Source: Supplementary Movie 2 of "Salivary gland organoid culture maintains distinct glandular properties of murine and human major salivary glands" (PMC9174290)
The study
The authors grow three-dimensional organoids in Matrigel from mouse and human major salivary gland tissue, and test their cell types, gene expression and responses to neurotransmitter-type stimulants.

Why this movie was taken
It is one of three movies testing how human submandibular gland (SMG) organoids respond to different stimulants; this one is isoproterenol, an adrenergic agonist (1 µM in the methods). For this assay, organoids were first placed in differentiation medium, which contains a Notch inhibitor (DAPT); the related figure gives 1 month in growth medium, then 3 days of differentiation. It is a single-panel brightfield view with no fluorescent marker, centred on one organoid, with out-of-focus objects around it. The methods say individual organoids were recorded in imaging solution for 1 h immediately after adding the compound; no clock is printed and the frame interval is not given, so it is unsure whether the file covers the full hour. Scale bar 100 µm.

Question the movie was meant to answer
Does the organoid's size, shape or appearance change after isoproterenol is added, and if so how and when?

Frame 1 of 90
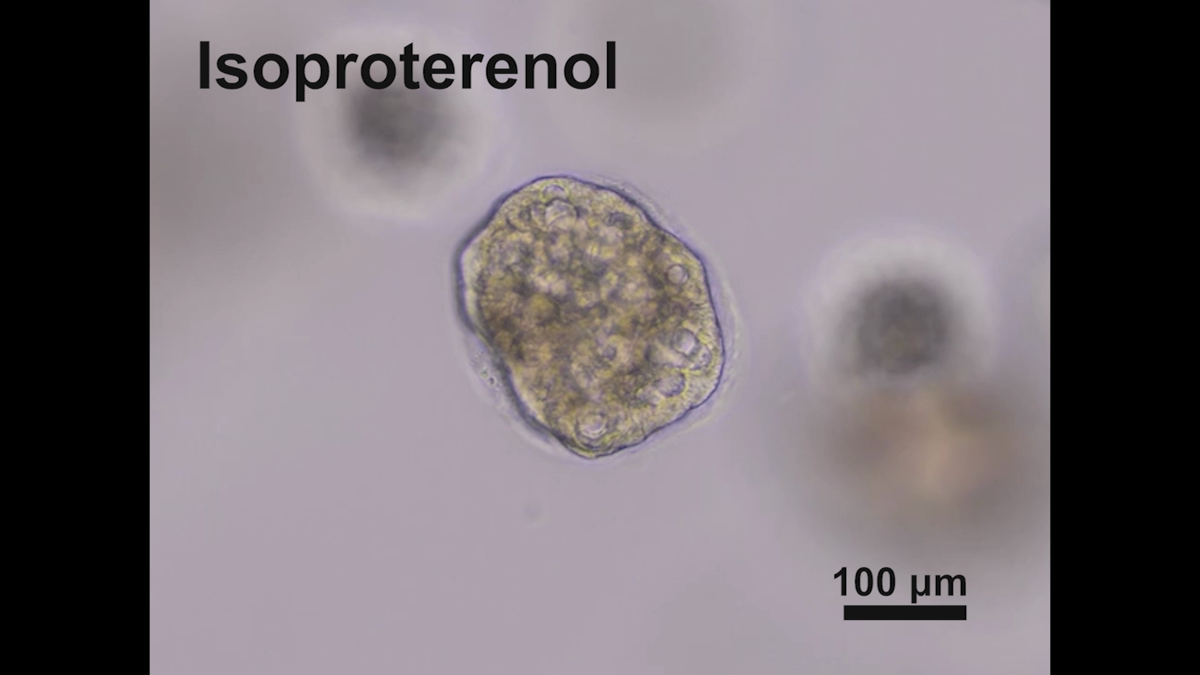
This human submandibular organoid is a closed ball of salivary epithelium, its cells' basal sides probably facing the Matrigel and their apical sides any internal lumens. A month of growth followed by Notch inhibition with DAPT is meant to push its progenitor-like cells toward mature, secretory fates.

In the native gland, muscarinic input raises calcium and drives most of the fluid secretion, whereas isoproterenol acts on β-adrenergic receptors, through Gs, cAMP and PKA. In acinar cells this mainly triggers exocytosis of protein granules, although the cAMP-activated chloride–bicarbonate exchanger Ae4 can also support fluid secretion. In native ducts cAMP opens CFTR, which there serves chloride reabsorption and bicarbonate secretion more than fluid output (PMC12939591). In an organoid without an outlet duct, any net movement of chloride or bicarbonate into a lumen would draw water after it and swell the ball. The movie therefore tests whether these cells have working receptors coupled to secretion.

At the start the organoid is compact, roughly 218 by 228 µm, with a smooth, slightly angular, continuous border that suggests an intact epithelium. Its interior is dense and granular, with no single large cavity. Several clear round profiles, about 15–25 µm across, lie mostly near the edge; they are probably small lumens, though vacuoles or rounded cells are possible without markers. This is the baseline: one frame cannot show whether a response has begun.

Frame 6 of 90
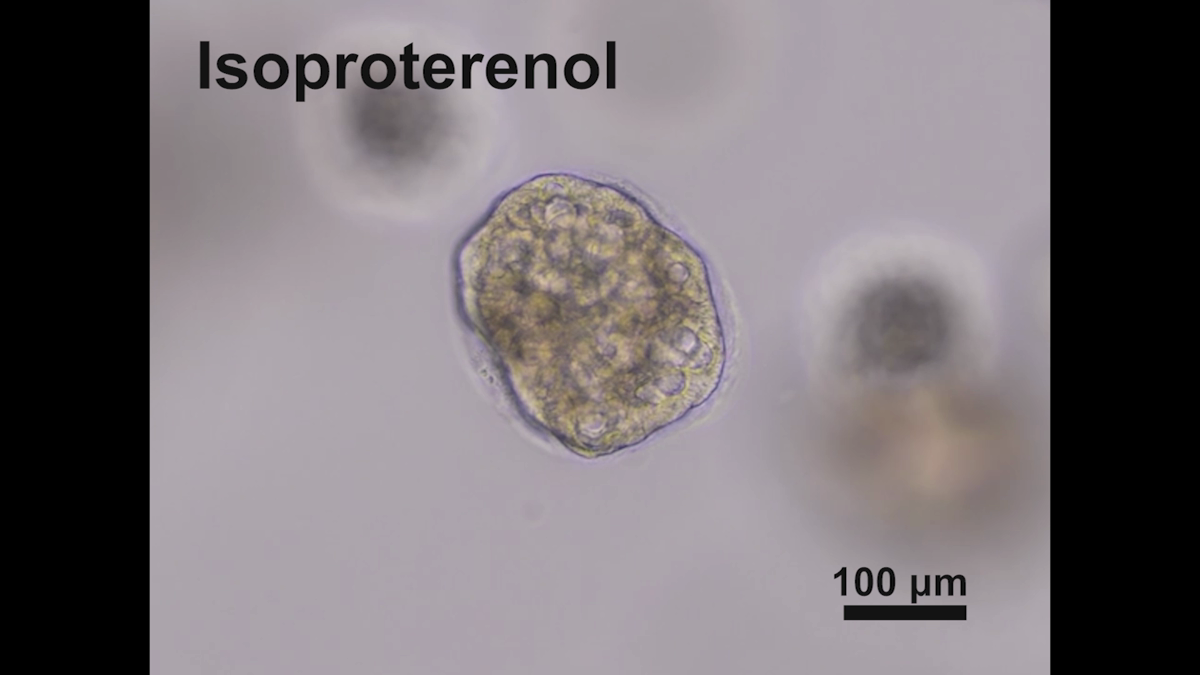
The organoid has probably begun to swell already, by an amount too small to notice at a glance. Its border has moved outward by about 0.2–1 µm on every flank, roughly 0.6% in diameter, while its angular shape is unchanged. Most of the clear round profiles near its edge widen by a similar fraction, none merges, and the dense interior has not opened into a cavity.

If the 90 frames cover the full hour, only about three minutes have passed since the first frame, so there is no obvious lag. In other epithelia β-adrenergic cAMP can rise this quickly, and ions followed by water could then start to enter many small lumens. A quick adjustment of cell volume to the imaging solution would look the same at this stage, and there is no recording from before the drug to separate the two. Granule exocytosis could also be under way, since single granules fusing would be hard to see in brightfield. The border gives no sign of rapid contraction or acute damage from the drug.

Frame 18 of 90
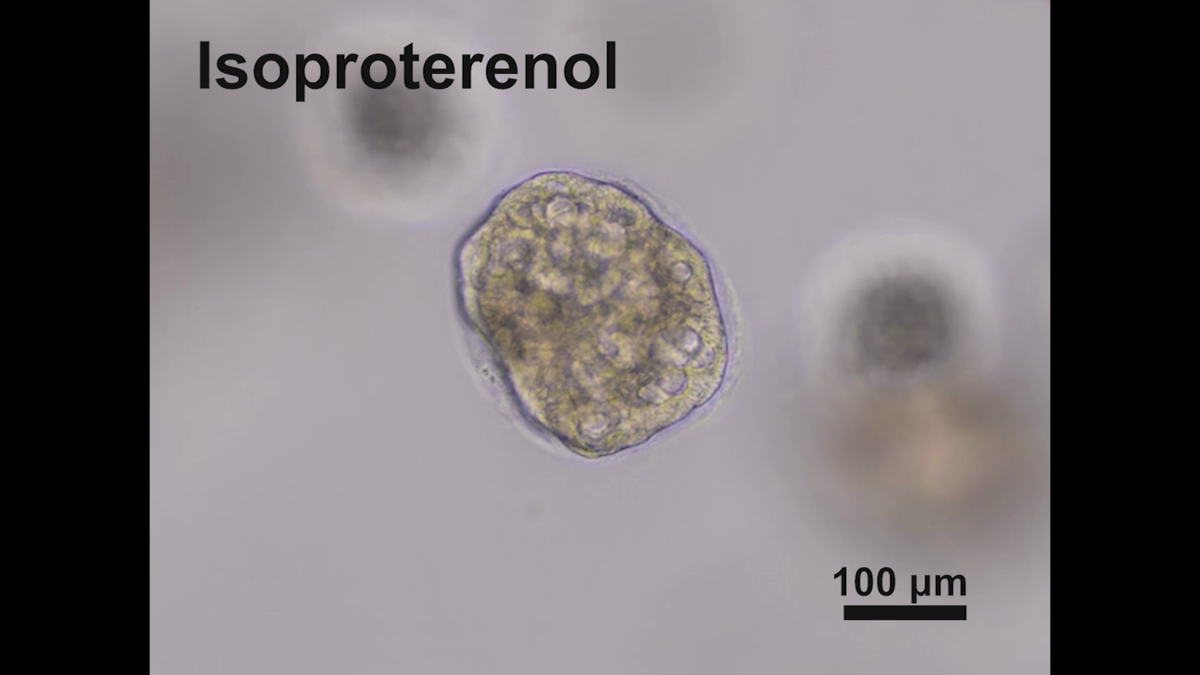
The organoid is swelling slowly on all sides. The whole preparation is drifting by 1–2 µm, which hides the movement of the flank beside the debris; relative to the neighbouring objects, every flank has moved outward by about 1–2 µm since the start. The organoid has not rotated, several clear profiles near the edge have widened slightly, and the dense interior looks a little paler.

The gain so far is about 1.6% in diameter, or about 5% in volume if the depth grew equally. Tissue near the edge and tissue deep inside have expanded by similar fractions. That would fit early fluid secretion, probably cAMP-driven chloride or bicarbonate exit with water following, spread among many small lumens, since no central cavity has opened. Swelling of the cells themselves, for example from the change to imaging solution, would also expand the tissue evenly. The epithelial border remains continuous, so any fluid is being held inside.

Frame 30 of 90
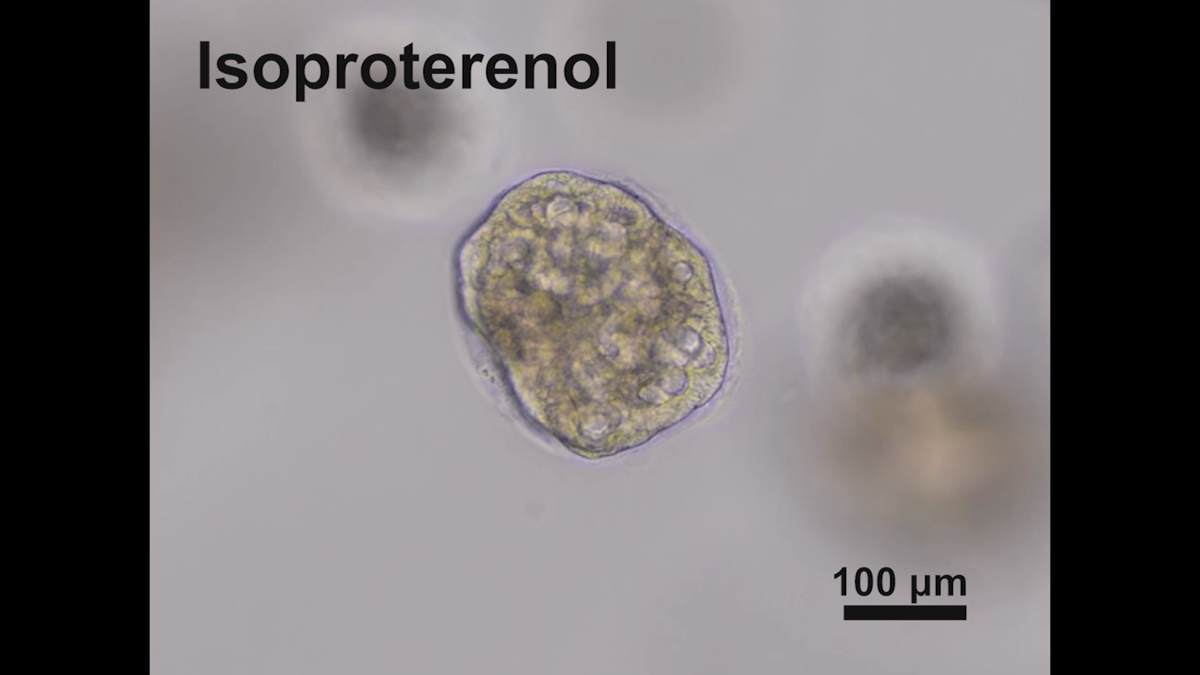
The organoid keeps swelling, but at about half its previous pace. It gains another 0.5% or so in diameter, with its flanks moving outward by about half a micrometre on average, and the clear profiles near its edge widen by no more than about 1%. None of them merges, and the interior pales very slightly without opening into a cavity.

If the file spans the hour, about 20 minutes have passed, long enough for β-adrenergic cAMP to have risen in other epithelia. The slowing suggests that net fluid entry is falling, perhaps because receptors desensitise, reabsorption or leak between cells catches up, or the epithelium and Matrigel resist further stretch; these are guesses. A fast early step that then tapers would also fit cells adjusting their volume to the imaging solution. Protein exocytosis remains possible, since it need not add much volume. The continuous border gives no sign of rupture or of a sudden loss of luminal fluid.

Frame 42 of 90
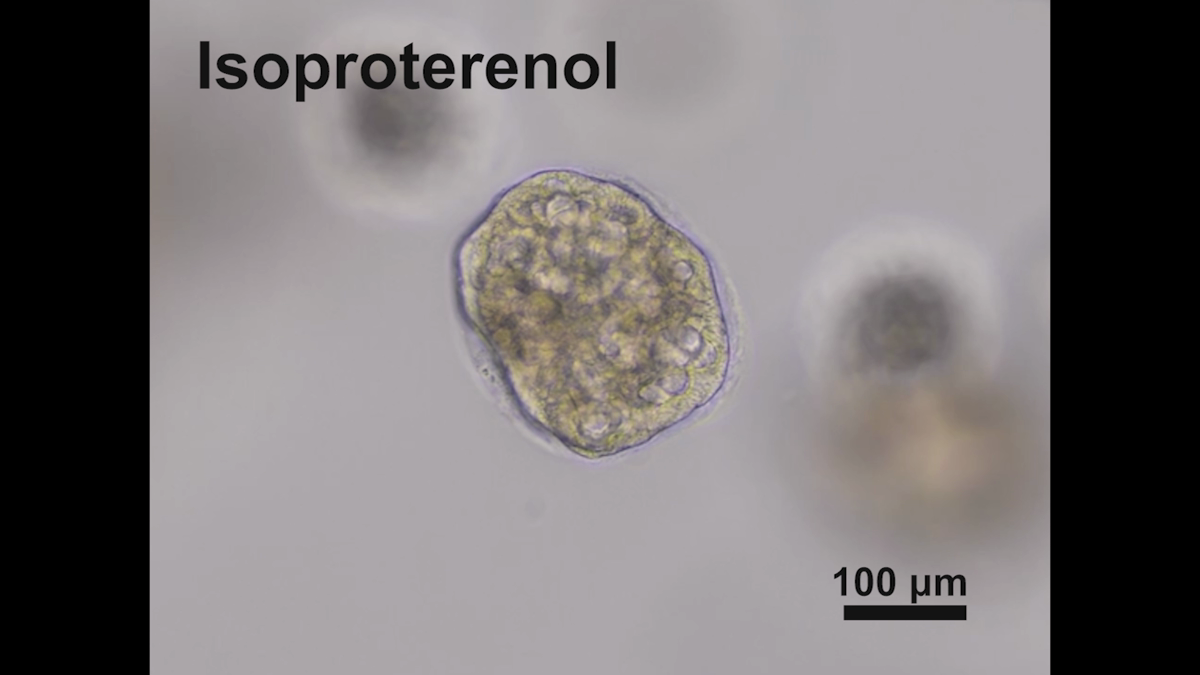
The organoid's swelling is now slow, but it has not stopped. Its diameter grows by about a third of a percent over this interval, bringing the total to about 2.5%, or near 8% in volume if the depth grew equally. The clear profiles near its edge widen by about 1% at most, and none merges or empties. Tissue near the border and deep inside has expanded by similar fractions, and no central cavity opens.

If the file spans the hour, nearly half of it has passed. A small gain need not mean a failed response: human gallbladder organoids given forskolin, a strong cAMP stimulus, grew only about 10% in an hour (PMC9171199). Few β-receptors, little CFTR, or small and poorly developed lumens could each limit net secretion here, and brightfield cannot separate them. Protein exocytosis with little water also remains possible. Even, tapering expansion still fits cell swelling as well as luminal filling. The intact outline shows no sign of gross drug damage.

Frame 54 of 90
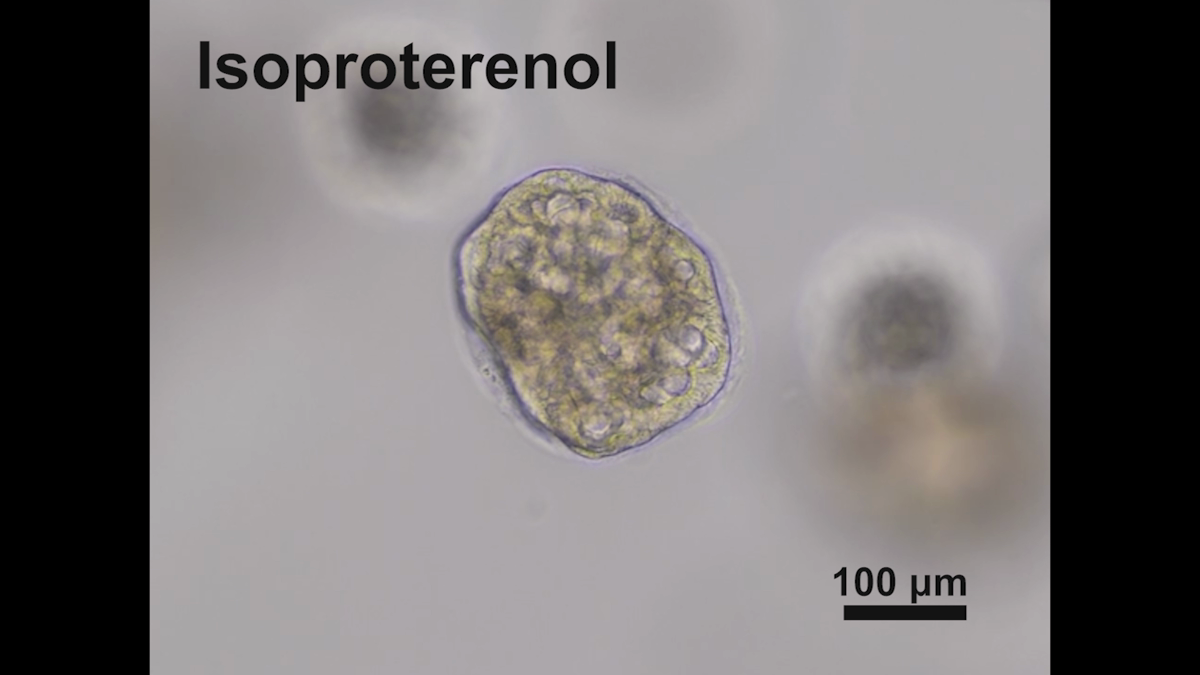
The organoid is still enlarging slowly, by about 0.5% in diameter over this interval and about 3% since the start. Several clear profiles near its edge now seem to widen faster than the organoid as a whole, by 1–2% each, and the boundaries between neighbouring ones persist. On profiles about 20 µm wide this is only a few tenths of a micrometre, so it is a hint rather than a clear event, and slightly crisper focus could add to it.

If real, the difference matters for the mechanism. Swelling of every cell should enlarge tissue and profiles about equally, whereas fluid pumped into closed lumens should widen the lumens first. If the file spans the hour, about 36 minutes have passed, so slow drug diffusion through the Matrigel is unlikely to be holding the response back. Modest net secretion under β-adrenergic drive is the likelier reading, perhaps with reabsorption offsetting much of it. Any protein exocytosis would remain invisible here.

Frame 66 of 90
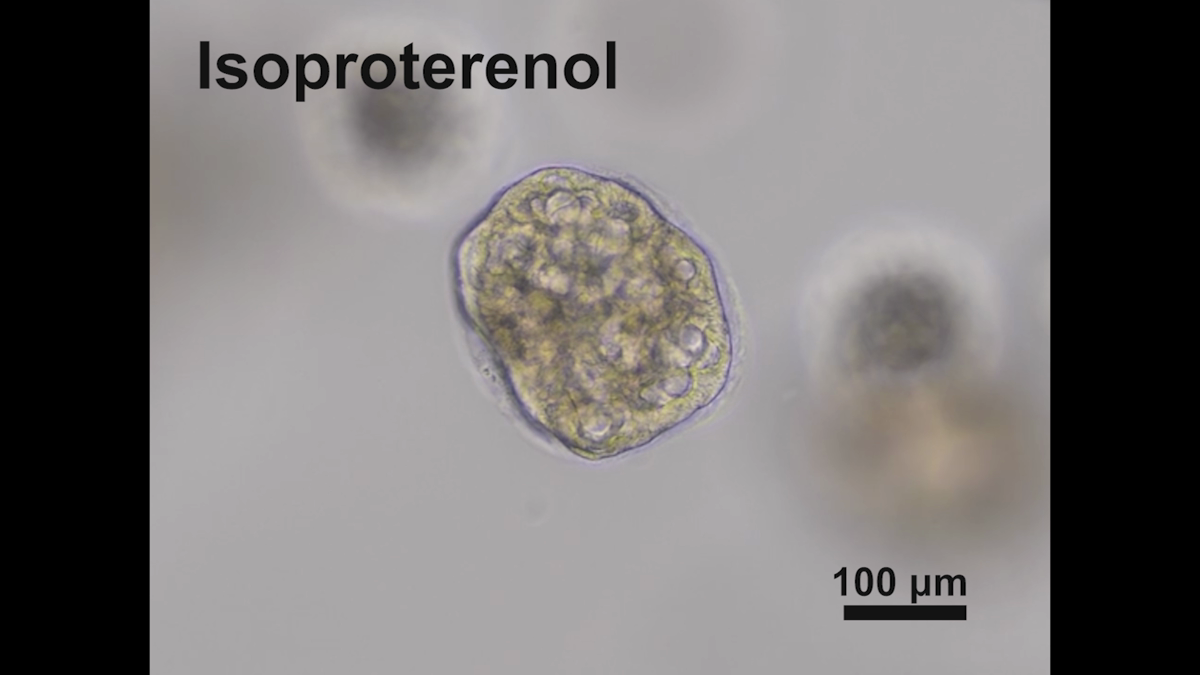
The organoid's swelling is speeding up again. Its diameter grows by about 0.7% over this interval, half as fast again as in the one before, and the flank with the large clear profiles moves out the most, by roughly 1–1.5 µm. The total gain is now about 3.7% in diameter, or about 11% in volume if the depth grew equally.

The clear profiles near the edge widen faster than the whole, most by about 2–3.5% in this interval, without merging, and no central cavity opens. Since the start the interior has expanded more than the outermost 10 µm of epithelium, where earlier the two grew evenly. This shift favours fluid filling many small lumens inside, which stretches the outer wall, over equal swelling of every cell. A small focus change may sharpen the profiles but would not move the flanks apart.

If the file spans the hour, about 44 minutes have passed, and the continuous border gives no sign of rupture or emptying.

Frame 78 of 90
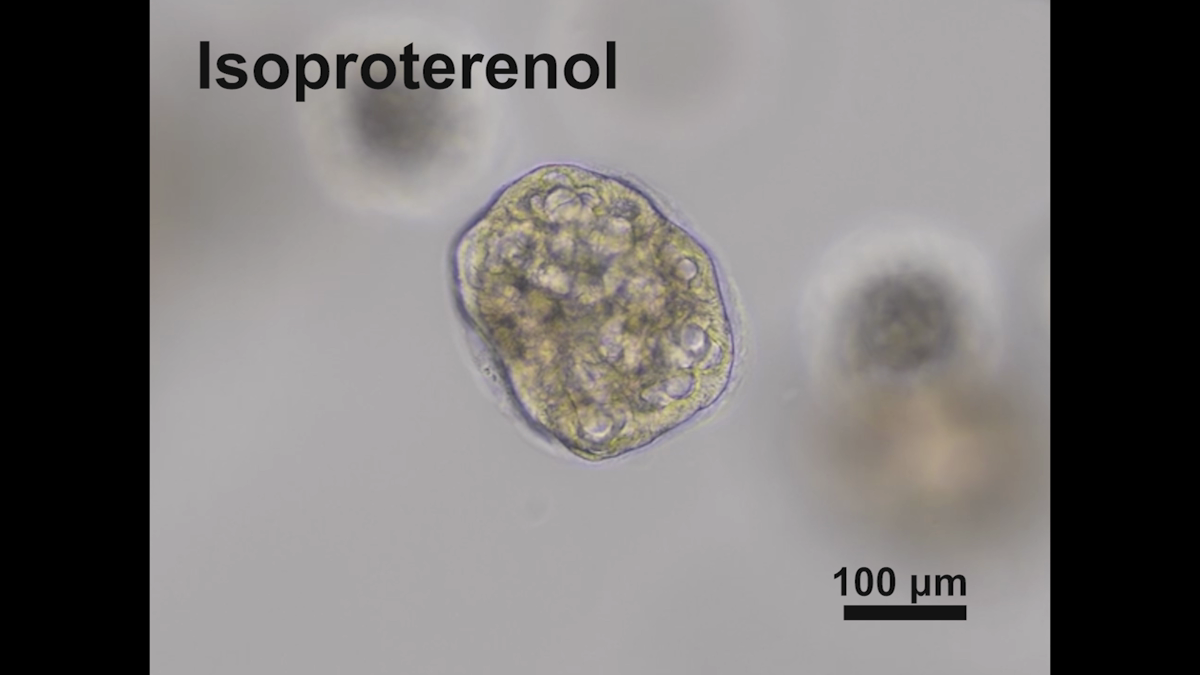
The organoid swells faster still, gaining about 1% in diameter over this interval, with every flank moving outward by roughly 0.5–2 µm. The debris and neighbouring objects barely shift over the same frames, so drift cannot account for it, and there is no rotation.

Four of the five clear profiles followed widen by about 3–4%, three times the gain of the organoid, and the largest one near the edge looks rounder. None merges, and no central cavity opens. The interior continues to expand while the outer rim adds little. This is what separate lumens filling behind a stretching epithelial wall would look like, probably through cAMP-driven chloride or bicarbonate transport with water following. Fluid-filled vacuoles inside cells would look similar without markers. Slow osmotic swelling of all the cells fits less well, because it should thicken the rim too, but an untreated organoid would be needed to exclude it. The unbroken border shows no sign of rupture or of lumens emptying.

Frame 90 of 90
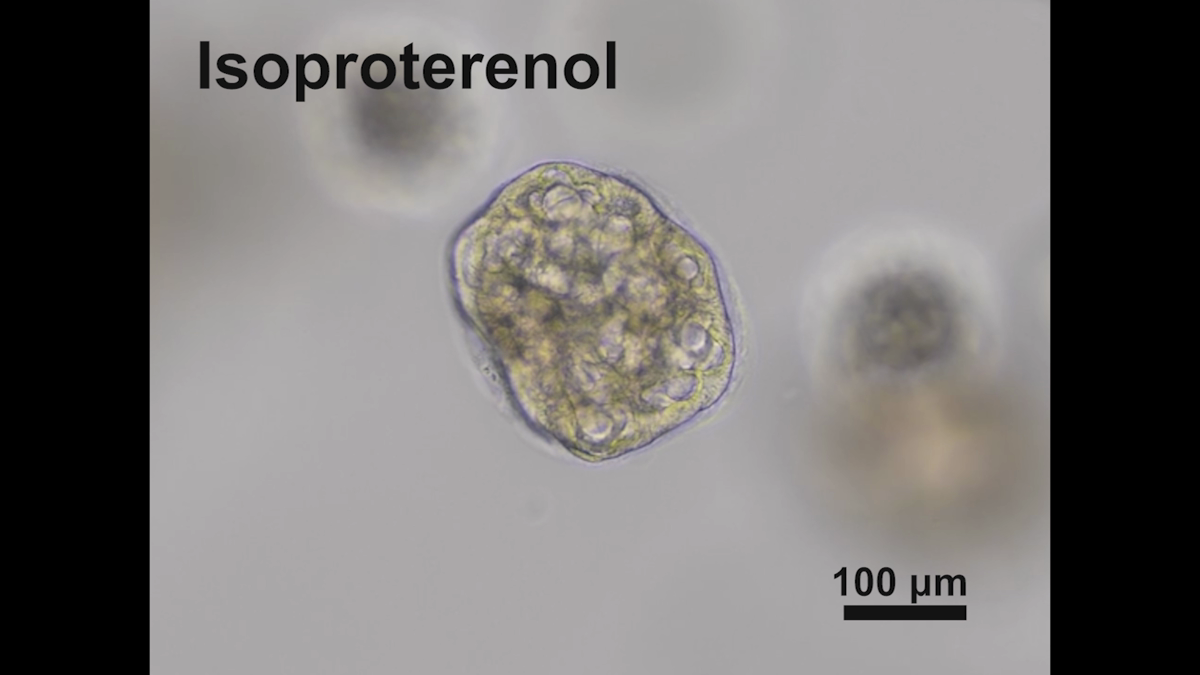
The organoid goes on swelling to the end, as fast as at any time since the opening frames, with no sign of levelling off. It gains about 1.1% in diameter in this interval, and every flank moves outward. Most clear profiles near the edge widen by another 3%, none merges, and no central cavity opens; the cluster near one pole moves outward with its border while its main profile hardly widens.

The organoid now spans roughly 232 by 242 µm. Since the first frame it has gained about 6% in diameter, or 12% in outlined area and near 19% in volume if it expanded equally in all directions. Four of the five profiles followed are 12–17% wider than at the start, and the interior has expanded two to three times as much as the outermost 10–20 µm of epithelium.

β-adrenergic cAMP signalling probably drives ions and water into many small closed lumens. Cell swelling may contribute, and protein exocytosis is not resolved here. The intact border shows that the epithelium stretched without rupturing.

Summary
This human submandibular organoid is a closed salivary epithelium without an outlet duct, so fluid pumped inward should stay and swell it. Isoproterenol acts on β-adrenergic receptors, raising cAMP. In native acini this mainly releases protein, with some cAMP-driven anion transport; native ductal CFTR serves chloride reabsorption and bicarbonate secretion more than fluid output (PMC12939591).

The organoid swelled throughout, but not evenly. It grew from about 218 × 228 µm (frame 1) to 221 × 231 (frame 18), 223 × 232 (frame 42), 226 × 236 (frame 66) and 232 × 242 (frame 90). If the file spans the hour, these are about 0, 11, 28, 44 and 60 minutes. It swelled quickly at first, slowed to about a third of that pace around frames 30–54 without stopping, then sped up to about its opening pace by the end. The total gain is about 6% in diameter, 12% in area, or near 19% in volume if depth grew equally.

Clear peripheral profiles, probably small lumens, widened by up to 17%, mostly after frame 54. None visibly merged, no central cavity opened, and the border stayed intact.

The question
Yes: the organoid enlarges modestly while keeping its angular shape. Enlargement is measurable by frame 6, reaches about 1.6% in diameter by frame 18, and continues to the last frame. The interior becomes somewhat paler and its profiles clearer, though focus may contribute.

The movie shows the size change well, but not that isoproterenol caused it: there is no pre-drug period or untreated organoid, only one organoid is followed, absolute timing is uncertain, and protein secretion is invisible. The companion movies help a little. With carbachol, an organoid with one large lumen gained about 5% in area. With VIP, which also raises cAMP in many epithelia, a lumen-bearing organoid gained roughly 30% by mid-movie and then shrank somewhat, while a compact neighbour without visible lumens stayed within about 2%. The imaging solution therefore does not swell every organoid, but this is not a vehicle control for this one.

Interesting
The interior and most of its clear profiles expand more than the outer rim, chiefly in the second half. This could mean separate, acinus-like lumens that each fill, rather than one shared cavity or equal swelling of every cell. Confidence is fairly high that the profiles enlarge, moderate that the rim lags, since the organoid is seen in projection, and low that the profiles are lumens. Apical markers (ZO-1, ezrin) and a luminal dye, imaged in three dimensions with and without a CFTR inhibitor, would test it.

The swelling has an early phase that is even across the tissue and a late one centred on the interior. The first might be cells adjusting to the solution and the second secretion, or one response might fade and recover. Confidence in the two phases is good; their causes are guesses. Vehicle, propranolol and forskolin would separate them.

The flank beside the debris moves out by only about 4 µm, against 7–8 µm at the organoid's corners. Part of this comes from the organoid's shape; stiffer matrix or fewer secreting cells there are possible. Confidence is low. Beads in the Matrigel and local cell-type staining would help.

